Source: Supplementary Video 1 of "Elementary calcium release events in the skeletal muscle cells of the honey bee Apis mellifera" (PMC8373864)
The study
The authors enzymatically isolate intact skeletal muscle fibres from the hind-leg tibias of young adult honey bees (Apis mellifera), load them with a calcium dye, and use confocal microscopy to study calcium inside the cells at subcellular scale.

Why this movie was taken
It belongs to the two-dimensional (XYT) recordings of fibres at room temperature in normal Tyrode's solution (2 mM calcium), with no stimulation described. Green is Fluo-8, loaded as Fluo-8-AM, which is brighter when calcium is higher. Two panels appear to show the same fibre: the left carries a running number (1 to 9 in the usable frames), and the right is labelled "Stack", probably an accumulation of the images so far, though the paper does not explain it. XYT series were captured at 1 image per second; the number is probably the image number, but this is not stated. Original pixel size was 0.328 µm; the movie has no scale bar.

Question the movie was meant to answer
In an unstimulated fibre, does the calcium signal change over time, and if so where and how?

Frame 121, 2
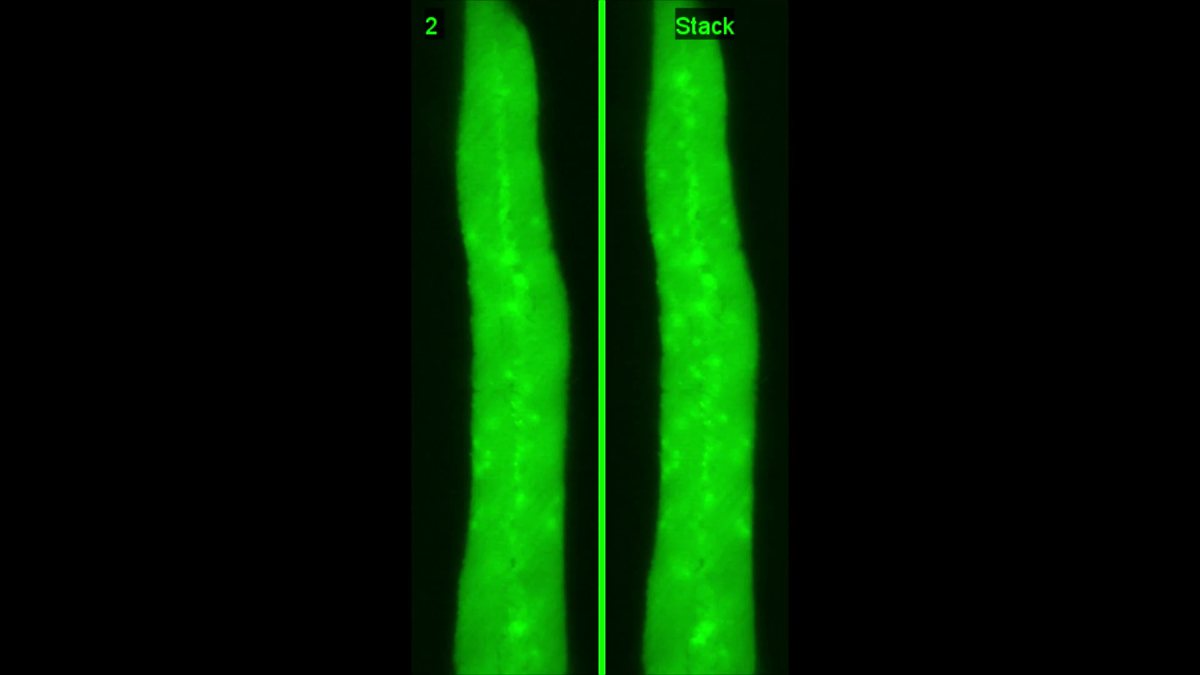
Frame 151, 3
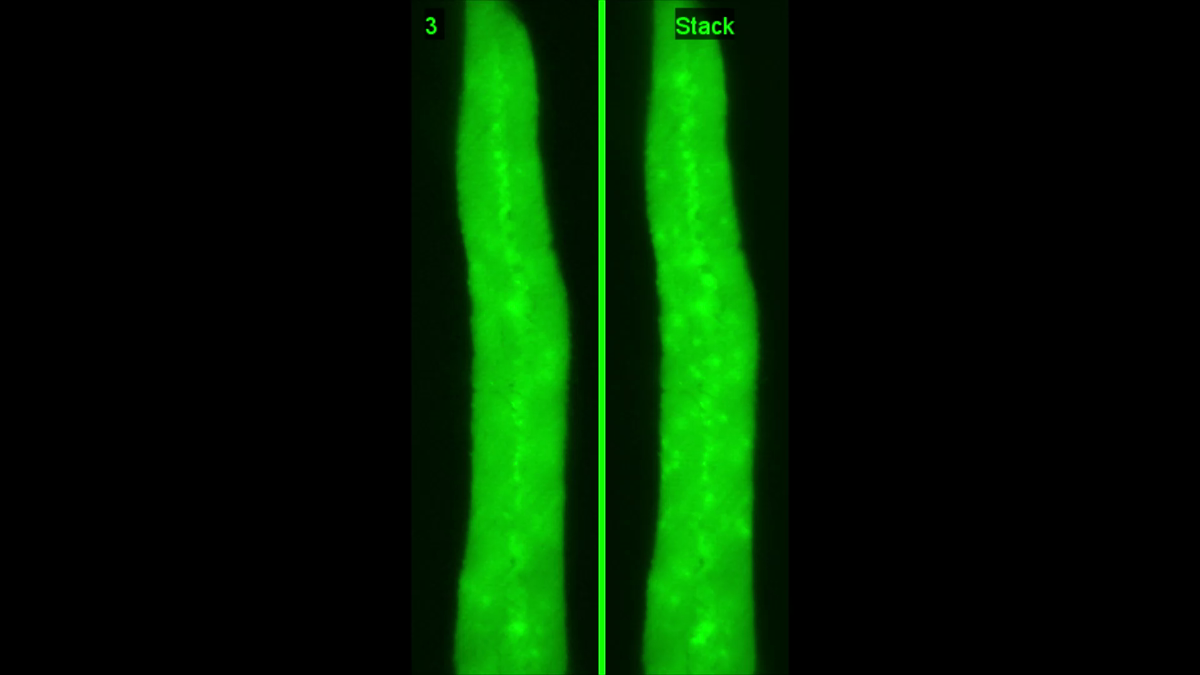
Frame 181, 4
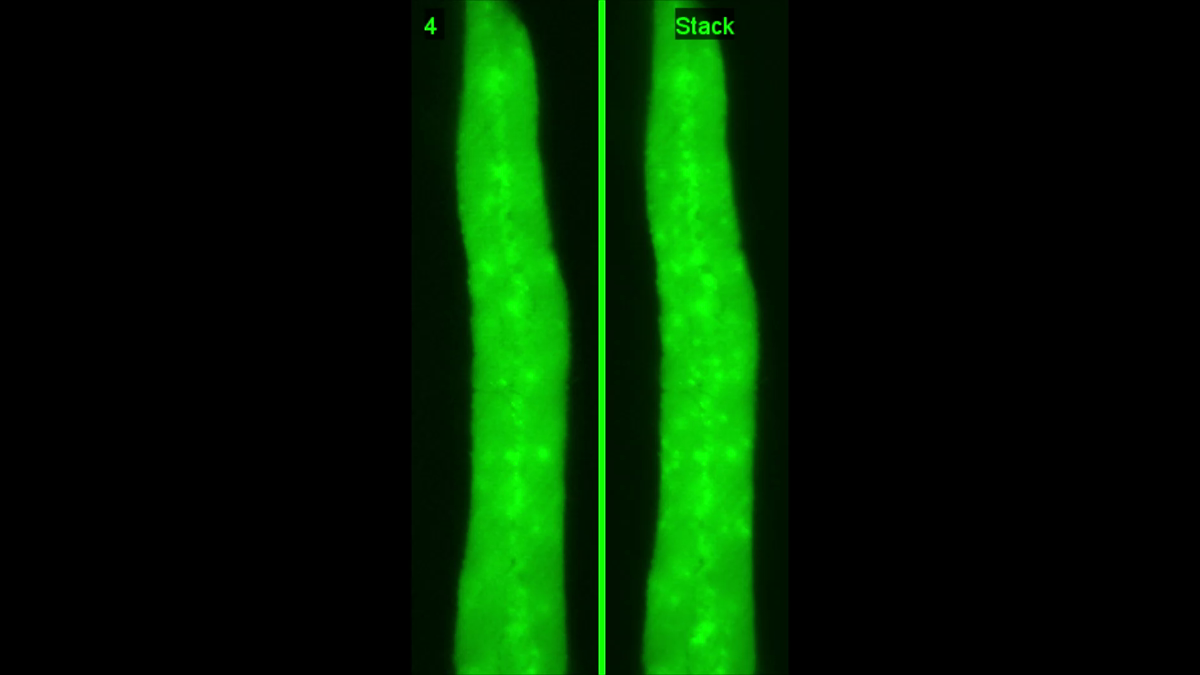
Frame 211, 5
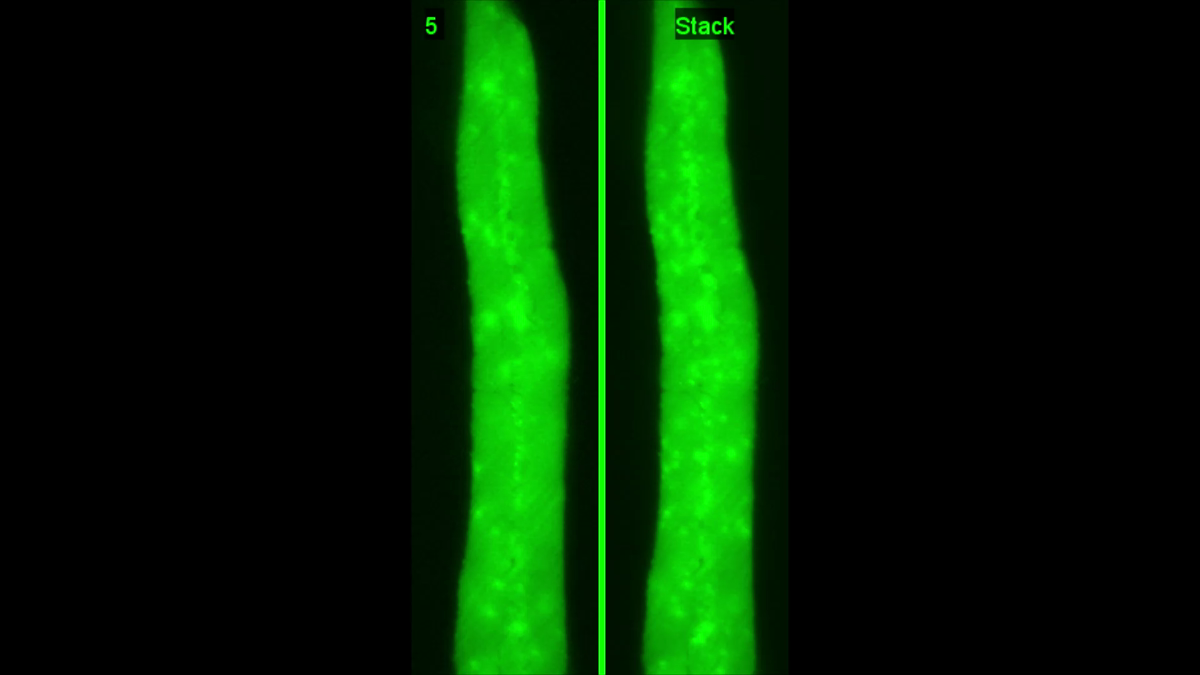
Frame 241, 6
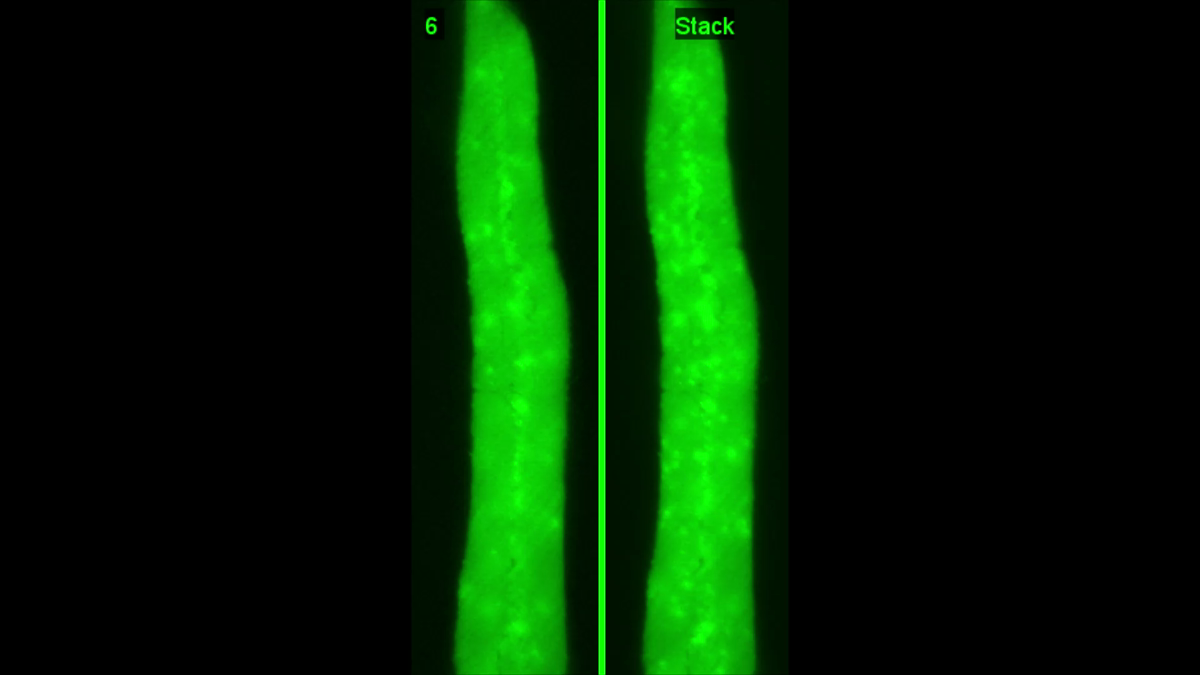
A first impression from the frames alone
A core site switches on between clocks 1 and 2, stays bright to clock 9, and changes size. Seen: the patch is only background at clock 1 and bright in all eight later images. It extends toward the broader end at clock 5 and retracts at clock 6, while most other spots turn over from image to image. Known: sparks normally last far less than the interval between images, although long-lasting events exist in other cells. Inference: this may be sustained or rapidly repeated ryanodine-receptor release, or an organelle (mitochondrion, nucleus or reticulum compartment) that took up calcium and kept it. The patch is near the display limit, so its true brightness changes are hidden. A core site with its own slow state is not explained by the background.

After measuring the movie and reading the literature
One bee-muscle calcium spot stays lit for seconds
In one resting bee leg-muscle fibre where calcium spots usually change from image to image, one spot on the central axis is dark in the first of nine images and bright and almost unchanged in the other eight; what keeps it bright was not tested.

This is one site in one fibre, seen in nine images. Whether it is calcium release could not be tested: there are no faster recordings, no stains and no blockers for this fibre, and its centre is clipped.

What is seen is firm. A place on the fibre's central axis is background at clock 1 and bright in the other eight images. Its lowest later value is 36 grey levels above clock 1; the next best place manages 10. My first count of recurring sites favoured this place by giving it its own baseline. With one rule for every pixel it still stands out, lit in eight of nine images at all three thresholds, while 500 random shifts never exceeded six. The fair count also showed something against uniqueness: a weaker core spot near the broad end is lit in eight of nine at the loosest threshold, dimming once, at clock 4.

The switch is not drift or refocusing. The fibre moved by at most 0.05 pixel and its fine texture matches before and after. The apparent growth at clock 5 is best read as a second spot about 18 pixels away, bright in that image only.

What keeps it bright? The authors describe hot spots firing sparks, bursts and embers, but their plotted example is at baseline most of the time. If each image is a snapshot, eight of eight needs activity about 69% of the time. The patch's unclipped flank is also steadier than 99% of the fibre, including other bright core bodies. That goes against ordinary random firing. It suits either a true release plateau or a compartment that filled and stayed full. I put release at about 50% and a compartment or dye-filled body at about 35%. Another recurring site was nearly as uniform over four images, so steadiness alone cannot decide.

The core holds a row of nuclei, but whether this spot touches one is unknown. Release lasting seconds, including near nuclei, is reported for vertebrate cells. The source paper neither mentions nor plots this site, and counts repeats in consecutive images as one event; all its figures and its supplementary figure were viewed. My searches found no insect example.

So the observation is real, its cause is open, and it extends a known kind of behaviour. The original unclipped series, then fast line scans through such a site with organelle stains, would separate release from storage.

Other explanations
1. A compartment on the core (mitochondrion, reticulum, nuclear edge) that filled with calcium and kept it, or a body that accumulated dye. About 35%. For: the extreme steadiness and a core that already contains lasting bright bodies. Against: the site shows no outline at clock 1 and has smooth spark-like edges; other core bodies vary more (SD 4.4-5.6 against 1.3), though passing sparks may add to theirs.
2. A small motile bright body that entered the plane by itself. About 10%. For: the clock-2 centroid is about 2 px from its later place. Against: no path visible. Not excluded at 1 s per image with clipping.
3. Fibre drift, focus shift, display rescaling or repeated frames. Under 3%.
4. Chance overlap of independent sparks. Under 2%: 0 of 300 position shuffles and 0 of 500 map shifts reached 8 of 9.

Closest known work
Nearest: PMC8373864 (source; opened), bee hot spots firing sparks, bursts and embers at one place. Same: a fixed site far more active than its surroundings. Differs: its plotted site returns to baseline, and no state lasting seconds or core location is reported.
PMC4701461 (opened, passages): says sparks of several hundred ms to seconds are widely observed, including near the nucleus in ventricular myocytes (citing Yang & Steele 2005, not opened), and models them as metastable states of coupled release units. Same: local, seconds-long. Differs: heart cells and model, not insect.
PMC7769825 (opened, passages) and PMC2575405 (opened, passages): frog and mouse sparks; nothing on a seconds-long single site in the passages returned.
PMC2234470 (not openable): mammalian embers, untested lead.
Left as new: only a single nearly steady seconds-long bright site in an insect fibre, mechanism unknown.

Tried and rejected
Stack panel as support (running maximum). Recovering clipped values from red/blue (uninformative). Sarcomere spacing as a scale (filter-edge peak), so sizes stay in pixels. The recurrence count with a special baseline, replaced by the common-baseline count. Growth of the patch at clock 5 (a separate adjacent spot fits better). The statement that the y 628 spot is unchanging: it dims at clock 4.

